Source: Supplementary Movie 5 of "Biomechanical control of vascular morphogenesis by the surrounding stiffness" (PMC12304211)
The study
The authors grow human umbilical vein endothelial cells (HUVECs) in a microfluidic chip, where the cells sprout into a fibrin-collagen gel and form branches containing a lumen (the hollow inside of the vessel). They ask how branch elongation and lumen development relate to each other.

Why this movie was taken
It is one of several examples in which a tip endothelial cell and the lumen close to it were followed together in one elongating branch. It appears to show endothelial cells alone, without added pericytes, gel crosslinker or extra pressure. Single panel, differential interference contrast (DIC, grey), no fluorescent marker. The red line is the trajectory of the tracked tip cell, followed by hand using the centre of its nucleus; a short piece is already drawn in the first frame. The clock at upper left reads hr:min, from 00:00 to 03:00, with images apparently 5 min apart. No scale bar is visible.

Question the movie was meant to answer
How does the tracked tip cell move over time, and what does the lumen near it do over the same period?

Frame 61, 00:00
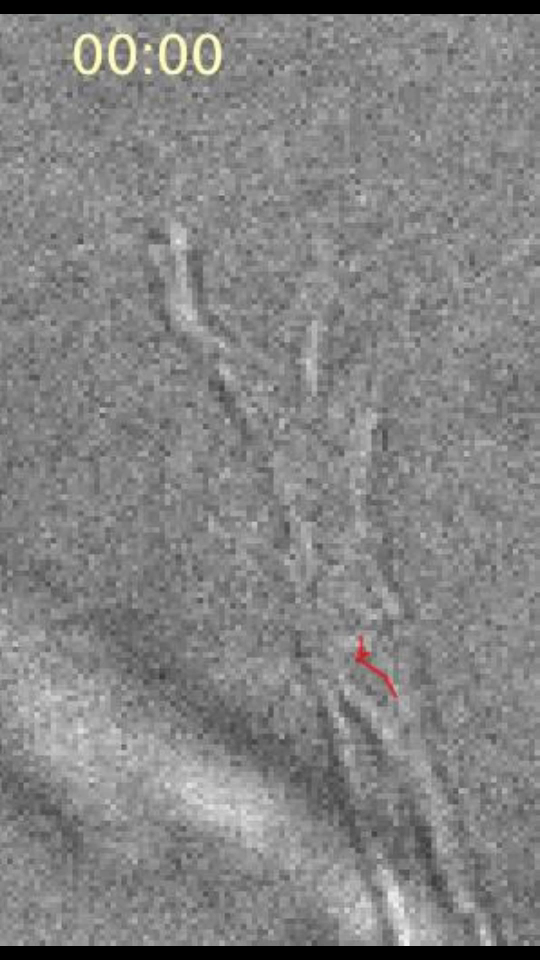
An endothelial sprout is invading fibrin-collagen gel from its parent vessel, led by a tip cell whose protrusions grip and pull on the matrix while follower cells trail behind, joined to it by junctions. In sprouts generally, actin-driven protrusion, matrix adhesion and local proteolysis carry the tip forward. Behind it, cells separate their apical faces, and fluid pressure can help widen the space into a lumen. The movie asks whether the tip cell's movement and the lumen's advance go together: the lumen might follow passively into a path already opened, or its arrival might affect how the tip cell moves.

At the start, the tip cell has reached far ahead of its nucleus, with long, thin processes that fork into the gel, the longest ending in a bent, high-contrast tip. Behind the nucleus, paired edges run down the stalk and converge just short of the tracked position. The space between them is probably the lumen's tapering front, although without a label DIC cannot separate a lumen from closely apposed cell borders. The short track already contains a kink and a small knot, so the nucleus has probably moved unevenly, pausing or reversing. The broad, blurred band beside the stalk is probably another vessel segment out of focus.

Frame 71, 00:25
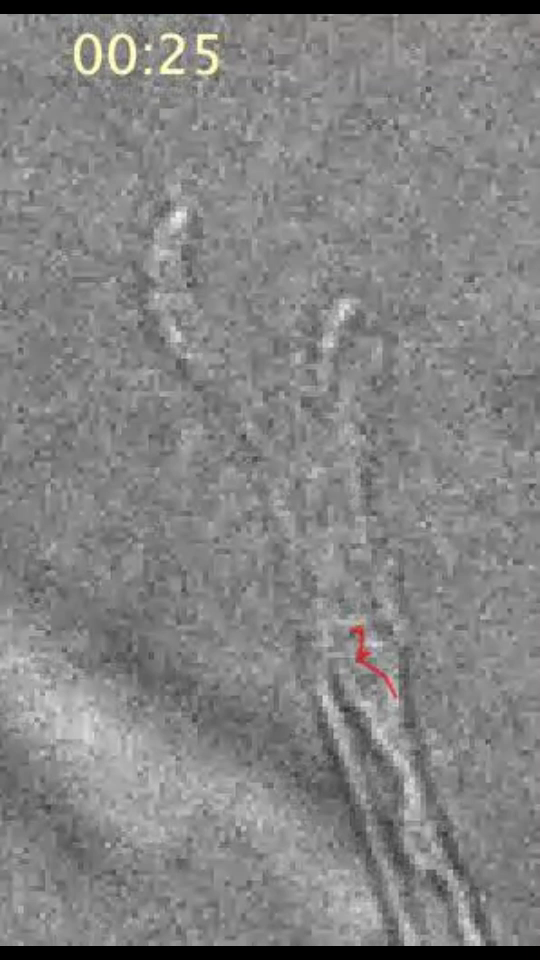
The tip cell keeps probing the gel, but its body barely moves. The nucleus inches forward by 00:05, holds its position until 00:20, then shifts sideways by 00:25. Meanwhile its front remodels: the longest process curves more at its end and reaches only slightly farther, while the shorter central one fades, is rebuilt, hooks forward into the gel by 00:20 and has already drawn part of the way back by 00:25. The cell is probably turning over actin and matrix adhesions at these ends without yet generating enough net traction to pull the nucleus and attached stalk forward.

The presumed lumen also fails to gain clear ground, its tapered front staying just behind the nucleus. Farther back, the inner border becomes more wavy and the stalk's outer edge stands out more, suggesting that a follower cell lining the space is changing shape, though a focus shift could sharpen these edges. So far, tip and lumen stall together, which does not show which, if either, limits the other.

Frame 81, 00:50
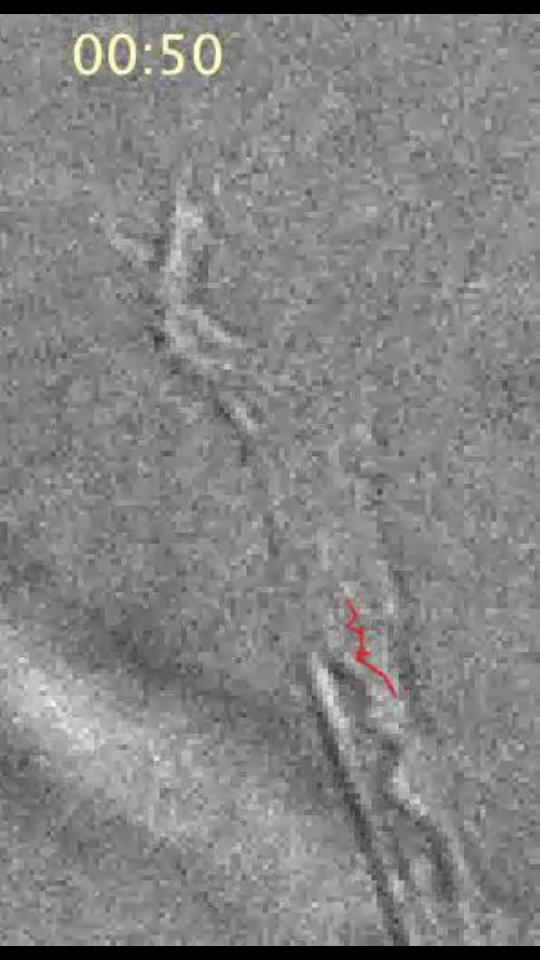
The tip cell shifts its outgrowth toward its longest process. The central process, already shortening at 00:25, rounds at its end by 00:30 and withdraws stepwise toward the cell body, so its extension was transient. The longer process survives, thickens and sprouts side branches by 00:50, although an edge of the cell front on the opposite side also persists. Probably the adhesions of the longer process hold and keep supporting actin assembly, while those of the central process release and actomyosin pulls it back.

The nucleus barely moves until 00:45, then takes a clear step forward by 00:50, perhaps as traction becomes concentrated along the surviving process.

Behind it, the presumed lumen mostly widens: its narrow front becomes broader and blunter, especially from 00:40, as the inner border on one side bows outward and grows wavier, while the front itself advances only slightly. Fluid pressure or reshaping of the lining cell could do this, though focus may contribute. Widening begins shortly before the nuclear step, but one sequence cannot show that it pushes the tip.

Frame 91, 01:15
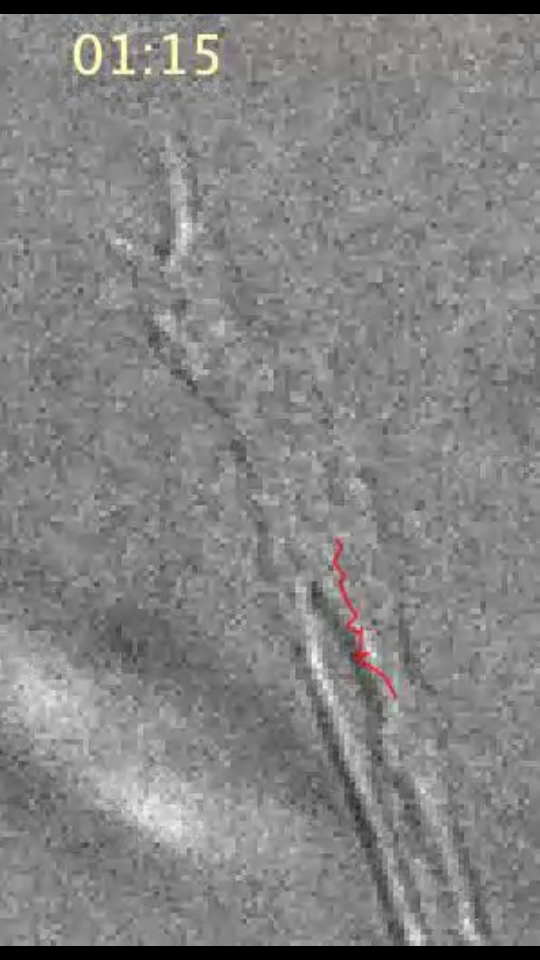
The tip cell shifts from stalling to forward movement in bursts, and the presumed lumen now advances with it. The nucleus takes large steps by 00:55 and 01:10, of about equal size, with a smaller one by 01:05 and near-pauses at 01:00 and 01:15. The lumen front gains little until about 01:00, then accelerates, most clearly by 01:10, and enters the stretch of stalk the nucleus had recently occupied. The nucleus therefore moves first, which fits a lumen filling a path already opened, but their shared surge leaves mutual coupling possible.

As the front advances, the wavy inner border straightens and the space becomes longer and more slender, so the earlier bulge was transient. Lining cells may be stretching forward, or fluid redistributing; focus may contribute.

Ahead of the nucleus, by 01:00 a second edge arcs across from the leading process, probably bounding a broad, thin lamella, and it fades by 01:15. The leading process meanwhile extends slightly and thins, probably keeping its grip on the matrix.

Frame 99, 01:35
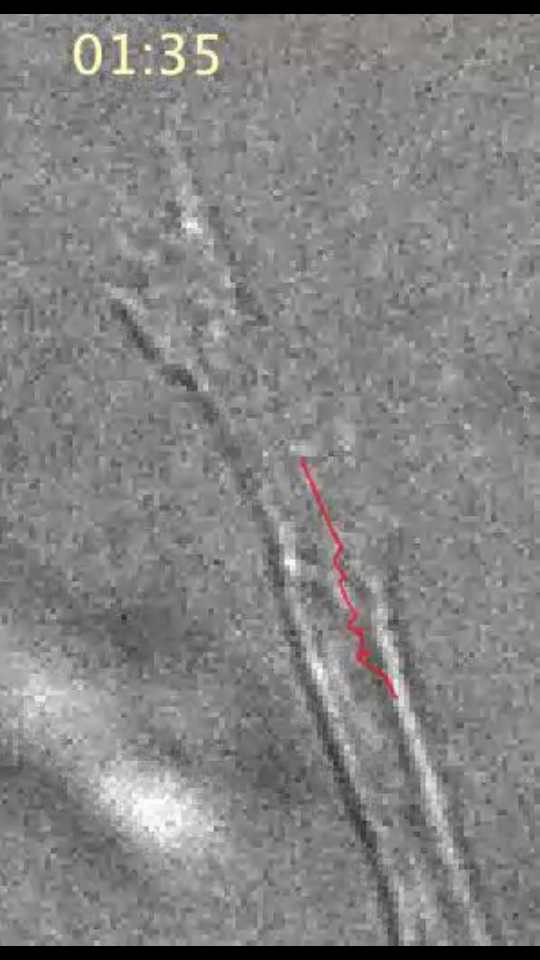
The tip cell pulls ahead of the presumed lumen, which then widens into the stalk behind it. The nucleus takes its largest step by 01:20, advances more slowly to 01:30 and nearly stops by 01:35, on a much straighter path than before, probably because traction is directed along one axis. The lumen front barely moves until 01:25, so this step does not need simultaneous lumen advance.

Between 01:25 and 01:35, the inner border shifts toward the opposite stalk wall, and the space becomes broad and blunt-ended, its front gaining less ground than the nucleus. A follower cell that had occupied that side may have flattened or moved, with fluid filling the room; a focus shift could exaggerate the change. Nuclear movement before widening favours a lumen that follows, although earlier the order was reversed.

At the front, a second edge reappears by 01:20 and persists, probably bounding a broad lamella. Its fading at 01:15 may therefore have been brief withdrawal or loss of focus.

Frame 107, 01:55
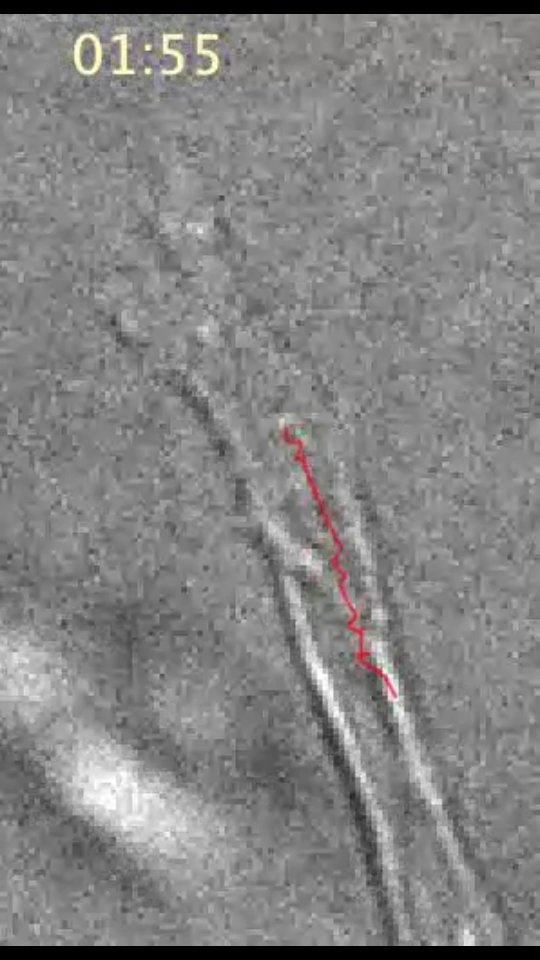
The tip cell slows again while the stalk just behind its nucleus is reorganised. The nucleus hardly moves until 01:40, then makes small, jagged steps, partly sideways at 01:50, and gains far less ground than in the previous interval. At the front, the leading process shortens slightly and the lamella's second edge breaks up from 01:45. The cell is probably losing or remodelling adhesions there, which would weaken its pull, although loss of focus could mimic part of this.

A dense spot inside the stalk from 01:40 is, by 01:50, part of an oblique ridge joined to one wall. The ridge may be a tip–follower cell border or the lining that caps the lumen; DIC cannot tell which. Along the opposite wall, the inner border extends forward by clearly more than the nucleus gains, so it closes about half of the gap behind it. If this border lines the lumen, the cavity is catching up along one side while the tip cell is slow. Widening at 01:35 was therefore followed by slowing, not by a surge of the tip, which argues against a simple push from behind.

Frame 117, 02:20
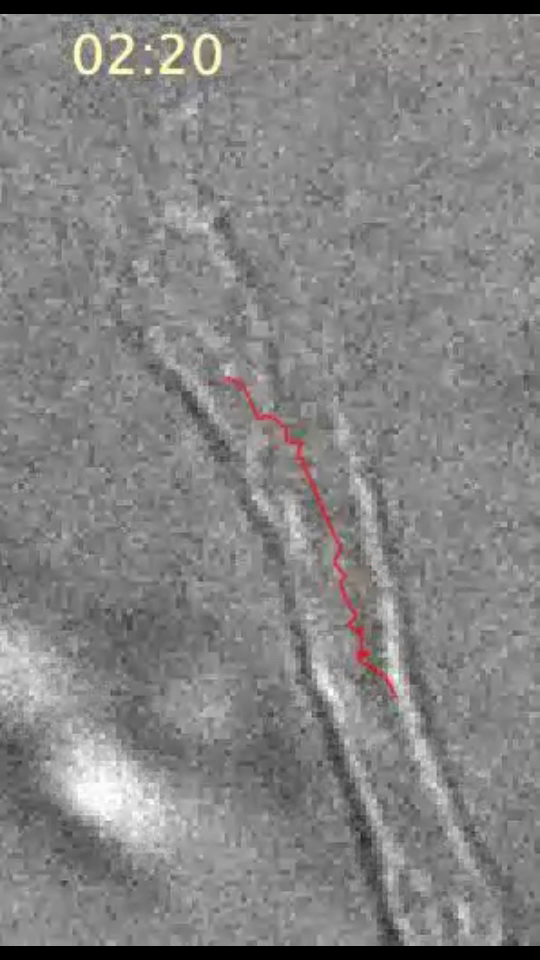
The tip cell speeds up again and changes direction, its nucleus turning obliquely toward the side of the leading process. It alternates forward steps, by 02:00, 02:10 and 02:15, with mostly sideways ones, by 02:05 and 02:20, and gains nearly as much ground as in its fast run to 01:35. Ahead of it, the second edge is re-formed from 02:00 and the two edges bound a broad front, with a faint thin process reaching beyond it by 02:10. The adhesion loss I proposed at 01:55 was therefore brief at most, and traction is probably being redirected.

Behind the nucleus, the oblique ridge shrinks to a spot by 02:00 and then lies along the stalk wall, leaving the space beside the opposite wall less obstructed. If the ridge capped the lumen, the cavity has probably opened past it; a follower cell flattening against the wall would look similar. The ridge shrinks in the same five minutes as the first forward step, so which came first is unresolved. The opposite border, which had been catching up, now gains little, and the nucleus draws away from it: renewed advance again comes while the clearest lumen border trails.

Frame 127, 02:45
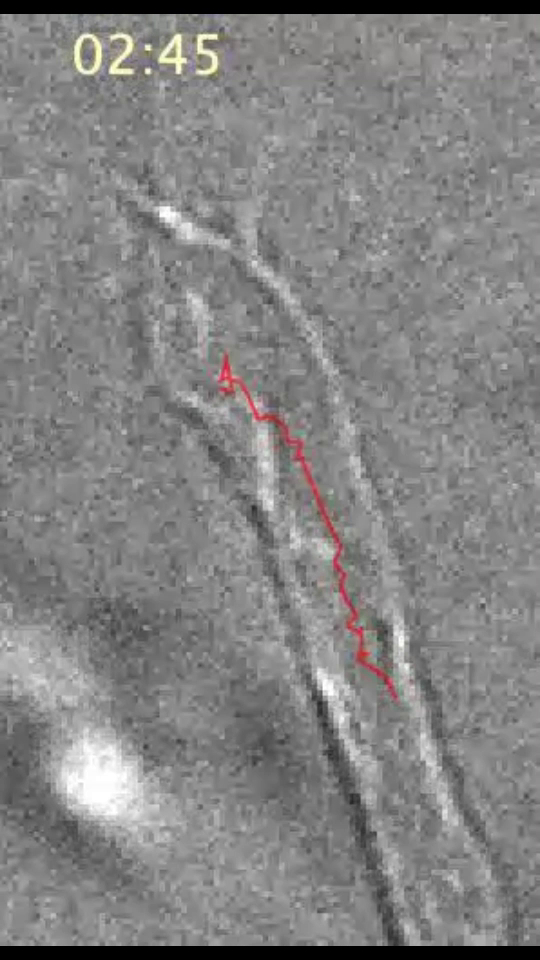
The tip cell stops advancing and its nucleus slips backward, while the stalk beside and ahead of it becomes broad and clearly bounded. The nucleus shifts slightly sideways by 02:25, edges forward by 02:30 and 02:35 to its farthest position, then by 02:40 falls back by more than it had gained since 02:20, and shifts sideways by 02:45. The front remains active: a dense process sharpens by 02:40 and swings toward the side of the turn by 02:45, with a short spike nearby. Protrusion alone is therefore not carrying the nucleus forward, probably because traction is being redistributed.

From 02:30, the opposite stalk wall extends forward, and by 02:35 it forms a smooth arc reaching the front process. The presumed lumen may now extend alongside and past the nucleus, with the tip cell displaced to one side; a spreading lamella, a separate space opening near the tip, or improved focus could look similar. The arc is complete while the nucleus makes its last small forward step, and the slip backward comes in the next five minutes. That order fits a lumen that holds the tip cell back, though the frames cannot show that it causes the reversal.

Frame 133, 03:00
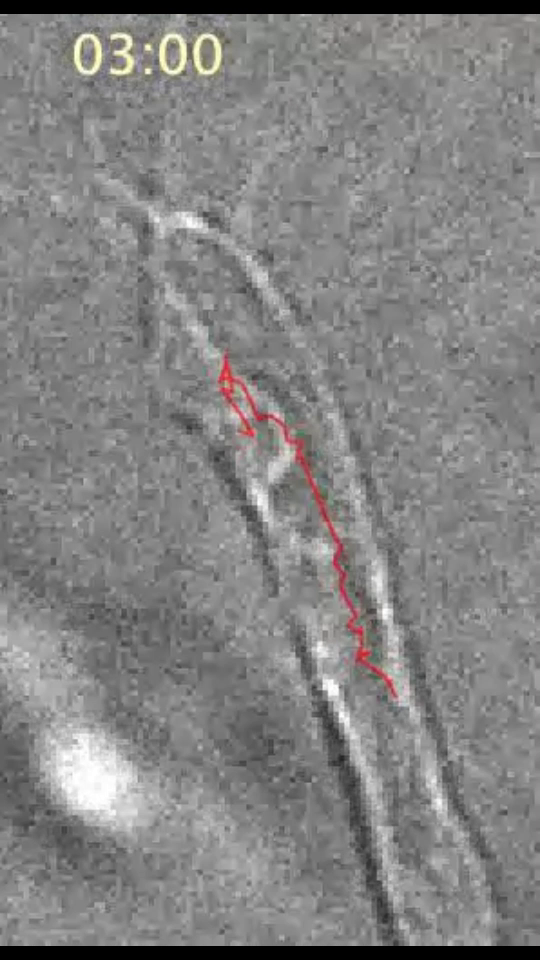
The tip cell now reverses clearly. Its nucleus moves back down the stalk in two large steps by 02:55, then shifts slightly, mostly sideways, by 03:00, ending near where it was at about 02:00 and having lost about a quarter of its advance. The front has not collapsed: its dense process dims and shortens a little, but fine extensions still reach into the gel. The cell body is therefore probably sliding back within a branch that stays anchored, with cortical tension or weakened traction as possible causes. An active U-turn is another: in aortic sprouts, some endothelial cells move forward and then turn back toward the base (PMC6594931).

By 02:55, a rounded outline closes ahead of the nucleus, and by 03:00 its inner edge runs straight back to the cell body, leaving a narrow, tapered space along the opposite wall. This strengthens the idea that the lumen has passed the nucleus, although thin cytoplasm could look similar. Behind the nucleus, a border bends into a hook, probably the displaced cell body bulging inward.

Across the movie, sustained advance came while the lumen trailed; reversal followed its apparent arrival. That order fits a lumen that restrains the tip cell, but does not prove it.

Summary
An endothelial branch elongates when its tip cell grips and pulls on the matrix while follower cells line a lumen behind it. Fluid pressure and cell reshaping can widen that space, although DIC shows neither force. Here the tip cell first stalls (00:00–00:45), probing the gel and withdrawing one process while keeping another. From 00:45 to 01:35 its nucleus advances up the stalk in bursts, the largest by 01:20, and the presumed lumen mostly trails it: their fronts surge together near 01:10, then the nucleus pulls ahead. The stalk behind widens by 01:35, tip movement slows, and the border along one wall catches up until 01:55. A second, oblique advance follows to 02:20 while that border hardly gains, then creeps to its farthest point at 02:35. By then the cavity's border extends forward, apparently past the nucleus. The nucleus then slips back in three large steps, by 02:40, 02:50 and 02:55, ending about level with its position near 02:00 and losing about a quarter of its advance. Fine processes remain in the gel, so the branch tip does not collapse with it.

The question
The movie answers this partly. The tip cell's movement is clear: stall, advance in bursts (00:50 to 01:35), slowing, a turning advance (01:55 to 02:20, creeping to 02:35), then reversal (track at 03:00). The lumen lengthens and broadens over the same period, trailing the nucleus at 00:50 and 01:35, and probably lies beside or ahead of it by 03:00. Forward movement therefore accompanies a trailing lumen, and reversal accompanies its apparent arrival. This fits a lumen that restrains the tip cell and argues against steady pushing from behind. Two companion branches compare: in Supplementary Movie 6 the tracked nucleus is nearly still beside a broad lumen and advances as the lumen ahead narrows, whereas in Movie 4 the nucleus has already slowed before a clear space appears ahead of it, so a lumen ahead may not be the only brake. In this movie the front is unlabelled, its order against the nucleus is uncertain after 02:00, and one branch cannot establish cause.

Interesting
The nucleus slides back after 02:35 while processes ahead stay extended, so protrusion and cell-body movement are probably uncoupled. I am fairly sure of the uncoupling, but not of its cause: lost traction, backward pulling, or an active U-turn of the kind seen in aortic sprouts (PMC6594931). Labelling F-actin, adhesions and nuclei of every cell, with matrix traction measurement, could separate these and show whether another cell takes over the tip.

The lumen seems to pass along one side of the tip cell, leaving its body against the other wall at 03:00. The space could lie between cells, within the tip cell itself, or have opened separately near the tip and joined; confidence is low to moderate. Mosaic membrane labelling with VE-cadherin, podocalyxin and confocal sections would show which cells line it.

The lumen changes shape unevenly: its lining is wavy at 00:50, slender by 01:15 and broad at 01:35. This may reflect fluctuating pressure or contraction of lining cells; confidence is low because focus shifts. Fluorescent luminal dextran with cortical actin, while altering pressure or myosin activity, could distinguish them.

